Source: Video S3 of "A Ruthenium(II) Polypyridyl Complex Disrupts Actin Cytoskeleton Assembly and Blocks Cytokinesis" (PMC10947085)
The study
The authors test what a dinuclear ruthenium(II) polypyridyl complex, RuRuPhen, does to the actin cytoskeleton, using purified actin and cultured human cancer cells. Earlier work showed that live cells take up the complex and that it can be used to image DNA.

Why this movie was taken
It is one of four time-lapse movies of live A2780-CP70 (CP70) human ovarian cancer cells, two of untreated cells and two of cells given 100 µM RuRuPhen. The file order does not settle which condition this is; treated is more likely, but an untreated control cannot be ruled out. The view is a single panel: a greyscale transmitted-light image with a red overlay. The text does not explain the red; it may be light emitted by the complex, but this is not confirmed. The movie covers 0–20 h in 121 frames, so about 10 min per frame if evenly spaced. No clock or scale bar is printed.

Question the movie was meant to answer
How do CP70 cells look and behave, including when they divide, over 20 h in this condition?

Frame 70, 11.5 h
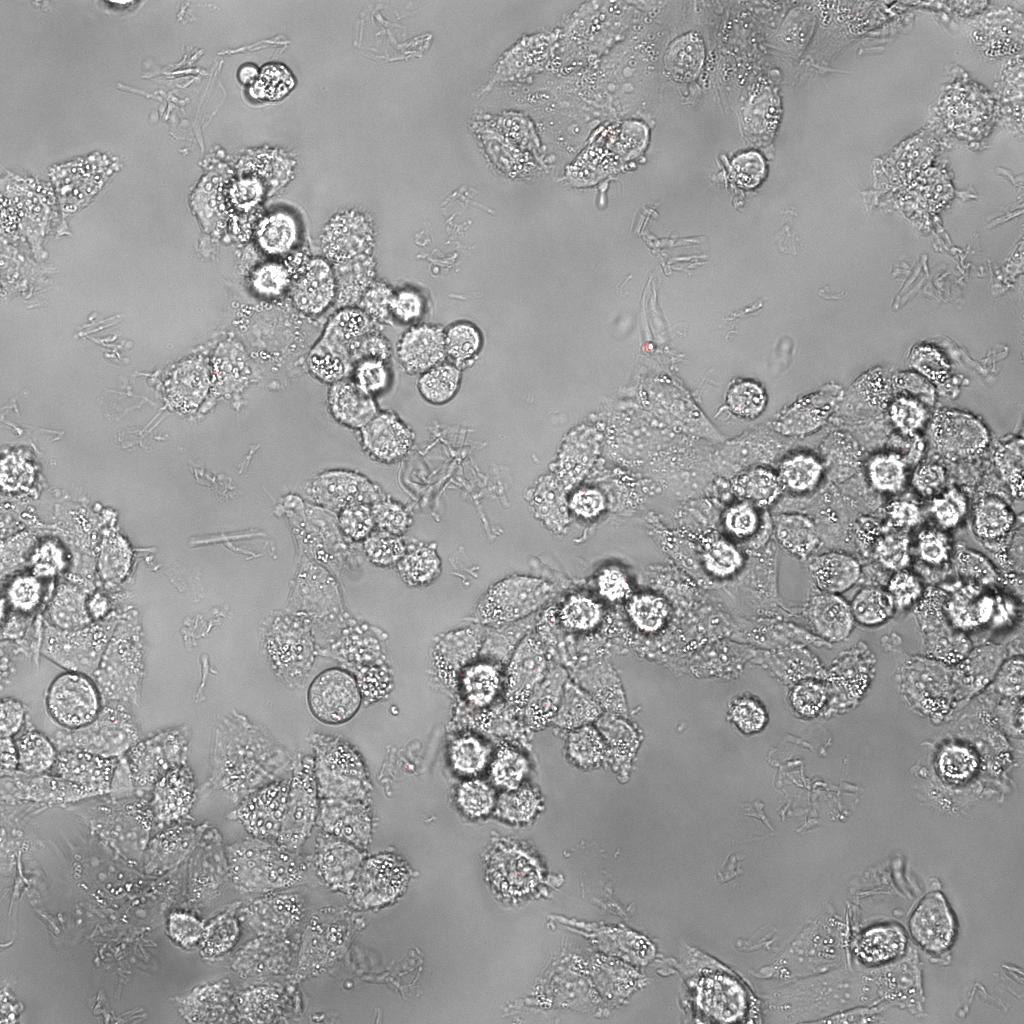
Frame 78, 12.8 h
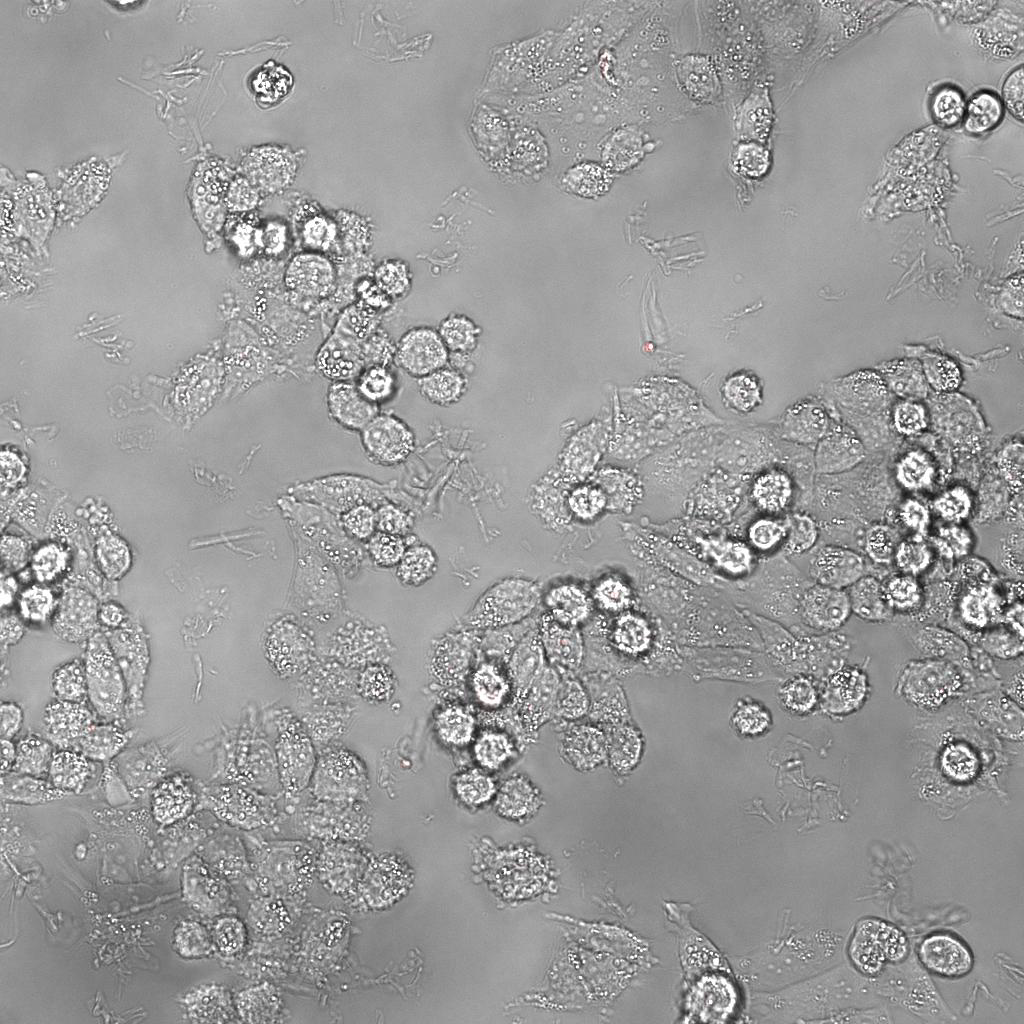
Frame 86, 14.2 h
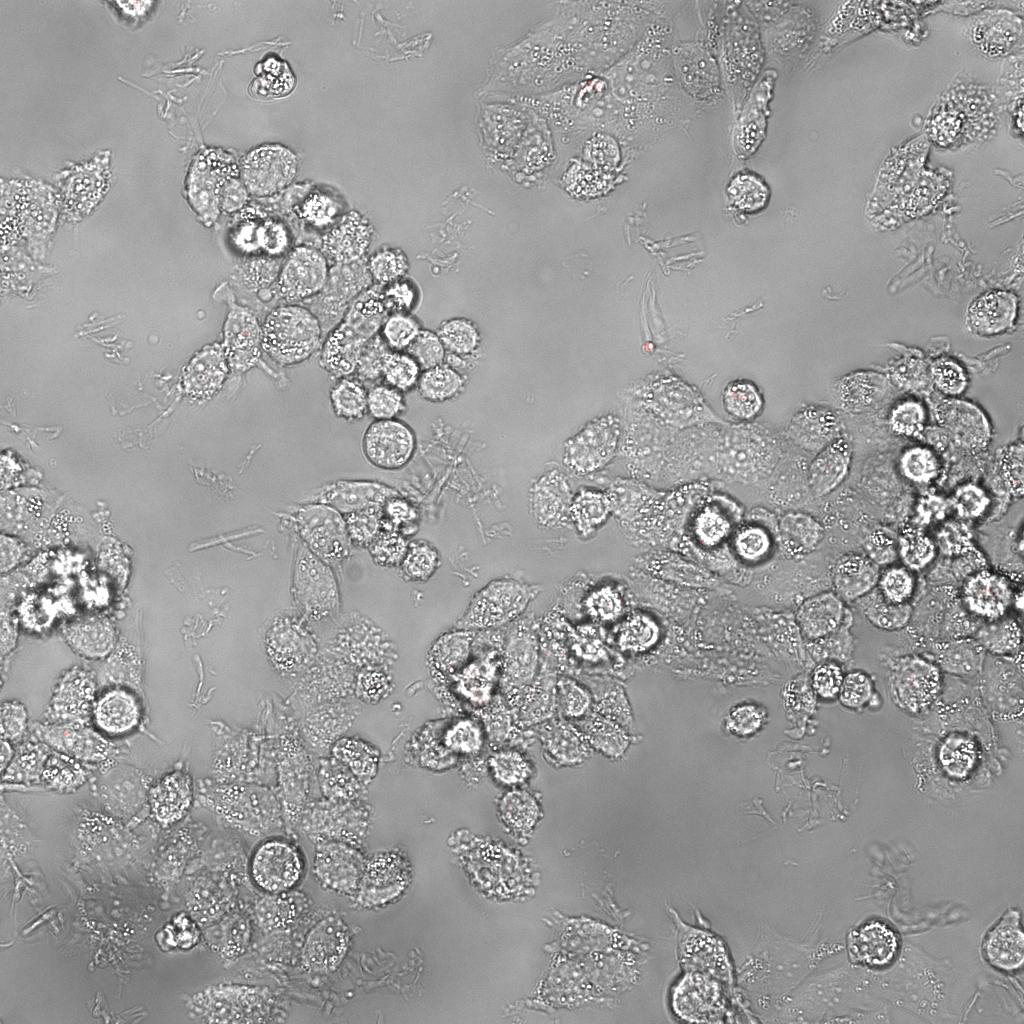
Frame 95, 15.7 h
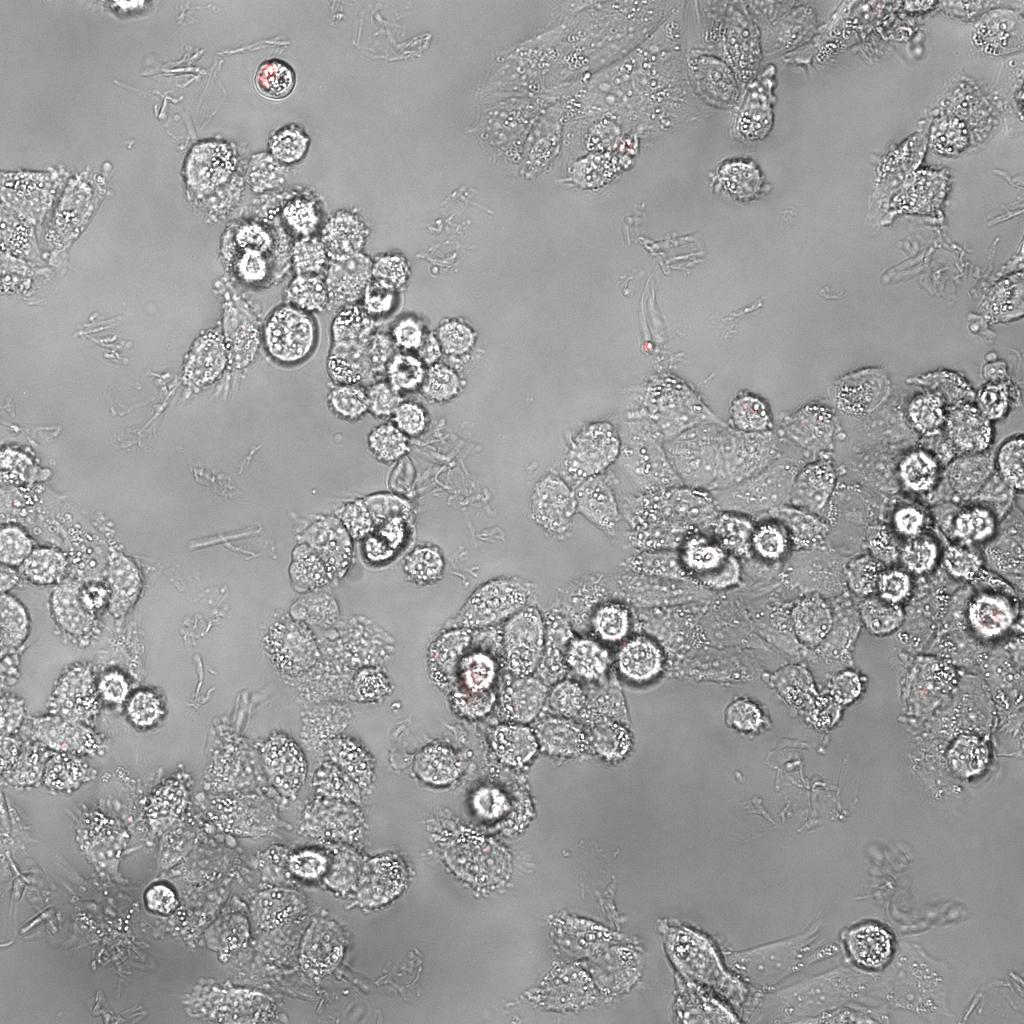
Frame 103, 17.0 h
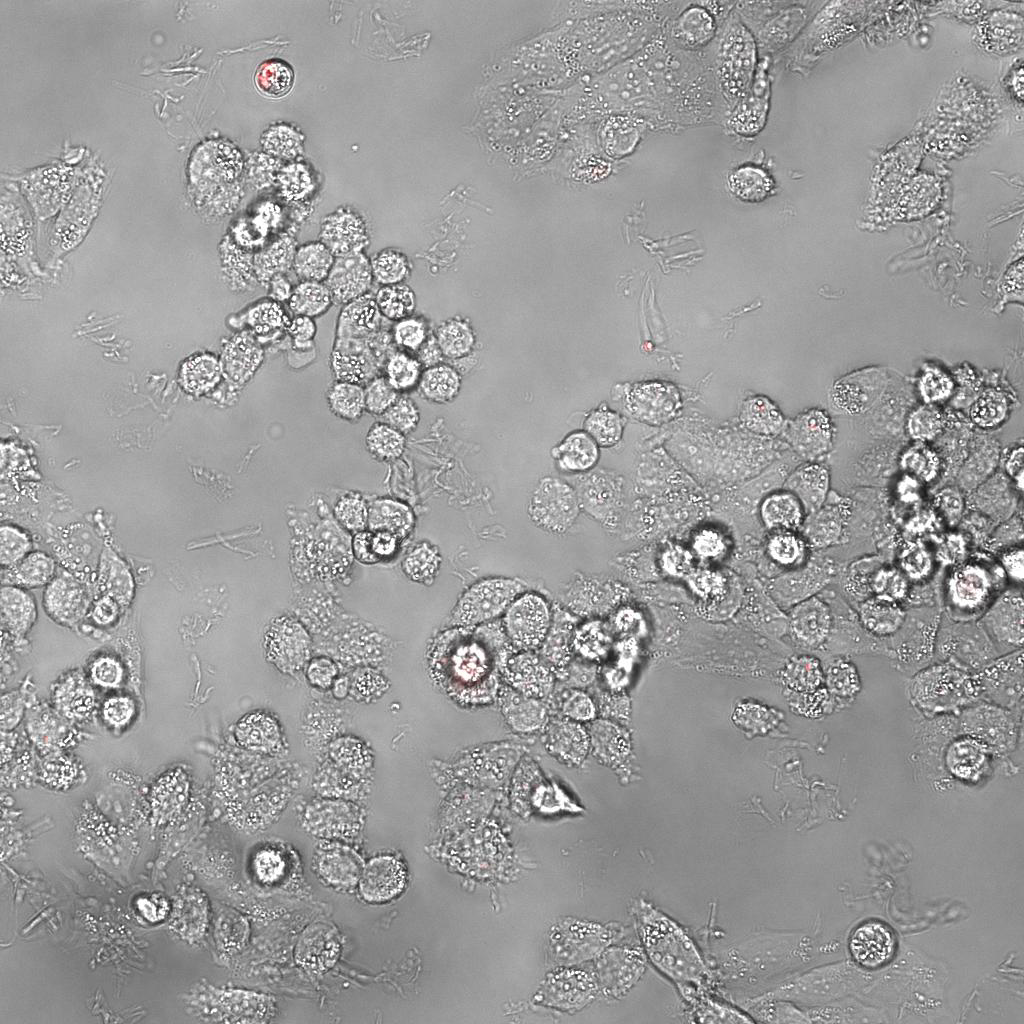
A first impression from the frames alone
Dying cells change shape before they gain strong overlay signal. Seen: the top cell is lobed at 11.5 h and clearly labelled from 15.0 h; the lower-left cell is lobed at 17.0 h and labelled from 17.8 h; the chain-tail cell is in small spheres by 18.3 h and labelled from 19.5 h. Known: apoptotic membranes usually stay sealed until late, and related dinuclear Ru complexes hardly emit until bound to DNA (PMC4298790). Inference: the signal may report late membrane failure, so the lag could measure apoptosis-to-leak time cell by cell. The lag differs several-fold (about 0.8 to 3.5 h). Autofluorescence of dead cells is an alternative.

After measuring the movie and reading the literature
Some dying cells bleb before they glow red
In a movie of cancer cells very probably treated with a ruthenium complex, 3 of 5 cells watched breaking into lobes turned red 0.8 to about 3.5 hours later and 2 stayed dark to the end; whether the red marks failure of the cell membrane was not tested.

Tests that would decide the cause are missing: there is no membrane dye, no caspase reporter, no spectrum, and I followed no unambiguous fragmented cell in an untreated movie. What follows is order and timing in a few cells.

All three cells named by the first reader change shape before red becomes visible. The top cell is lobed at frame 70 (11.5 h) and its red rises at frames 87-91. The lower-left cell is lobed at 103 (17.0 h) and red at 108. The chain-tail cell blebs by 109 (18.0 h) and is red at 118. The lags are 2.8-3.5, 0.8 and about 1.5 h.

They are not the whole story. Of five lobed or bulging cells that I followed, two were still dark at the end, one of them more than 6 h after lobing. Of five distinctly red cells, two had no lobing that I could see, including one that reddened slowly for hours. I chose the cells by eye, and red is visible only above a display floor, so this is no lag distribution.

In the top and tail cells red appears close to re-rounding or ballooning, the picture published for secondary necrosis. In the lower-left cell it begins while the cell is still lobed.

The movie is very probably treated: needle-like debris occurs here and in s005, not in s001 or s002. In s005 one dated cell repeats the order: contracted by 1.8 h, red from about 4 h. In the two probable controls I noticed no new onset, but s001 contains a granular red object from the first frame, so some signal exists without complex, and autofluorescence stays open.

The likeliest cause is that the complex, dark in water and bright when bound, lights up once the membrane fails (about 60%). Release of complex already stored in the cell would look much alike, since uptake is high in live cells.

The paper uses the movies for abscission, calls the live imaging bright field, and reports proliferation inhibition without apoptosis. Its Fig. 5 shows only dividing cells. Fig. S8 shows about 25% trypan-blue-positive cells at 48 h against about 12% in control, with cleaved caspase-3 barely detectable, so the deaths cannot be called apoptosis with confidence. The lag is not reported in what I read. This is an ordinary late stage of cell death, probably seen through an unusual dye. Frame 1 (a copy of frame 47) and frame 121 (red jump) should be left out of any reanalysis.

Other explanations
1. Redistribution of complex already inside the cell, without outer membrane failure (about 20%). For: high measured uptake, faint puncta in intact cells, red starting in a still-lobed cell, slow reddening without lobing. Against: coincidence with ballooning in 2 of 3 cells. Not separable here.
2. Autofluorescence of dead cells (about 15%). For: s001 shows a granular red object in apparently untreated cells from frame 1, so some signal exists without complex; no fragmented control cell was followed; gain unknown. Against: that object was not a new onset; s002 showed no red in sampled frames 11-111.
3. Optical or display artefact (below 5%). For: last-frame jump, display floor. Against: asynchronous onsets; refractile, fragmented neighbours stay dark.
4. Light damage from the emitting complex as cause of death (below 5%). Against: shape change precedes visible red in the 3 named cells; invisible damage is not excluded.

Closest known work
Nearest opened: PMC5216131 (passages): time-lapse of etoposide-treated macrophages, blebbing then ballooning as secondary necrosis, DFNA5-dependent. Same shape sequence; different cells, drug, no Ru emission.
PMC4298790 (passages): two dinuclear Ru-tpphz complexes as light-switch DNA probes; complex 1 actively taken up by live cells. Same probe class; no dying-cell time-lapse in passages read.
PMC6013783 (passages): cell-impermeable Ru light-switch complexes, with To-Pro-3 to mark dead cells. Related premise; no death timing in passages read.
Hits only, not opened: PMC6288192, PMC8289853, PMC12401683 (membrane permeabilisation after apoptosis); PMC5007472 (real-time PI, single cells, bacteria).
LEFT AS NEW: only the per-cell delay between lobing and red in this Ru-complex movie, from 3 timed and 2 censored cells, plus 1 in s005. The search was small (4 queries).

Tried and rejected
Global display step as cause: rejected for the three onsets, but real at frame 121. Frame 1 as baseline: rejected, copy of frame 47. 'Dying cells in general lobe before red': narrowed, 2 of 5 red cells had no seen lobing and 2 of 5 lobed cells stayed dark. 'Red comes only with rounding to a smooth sphere': narrowed to 2 of 3. Comparing red strength between movies: abandoned, scaling unknown. Lag distribution: not attempted, too few hand-picked cells. Control death to follow: in s001 the first candidate was a dividing cell, the second a shrunken cell without clear fragmentation, no clear red to frame 118.

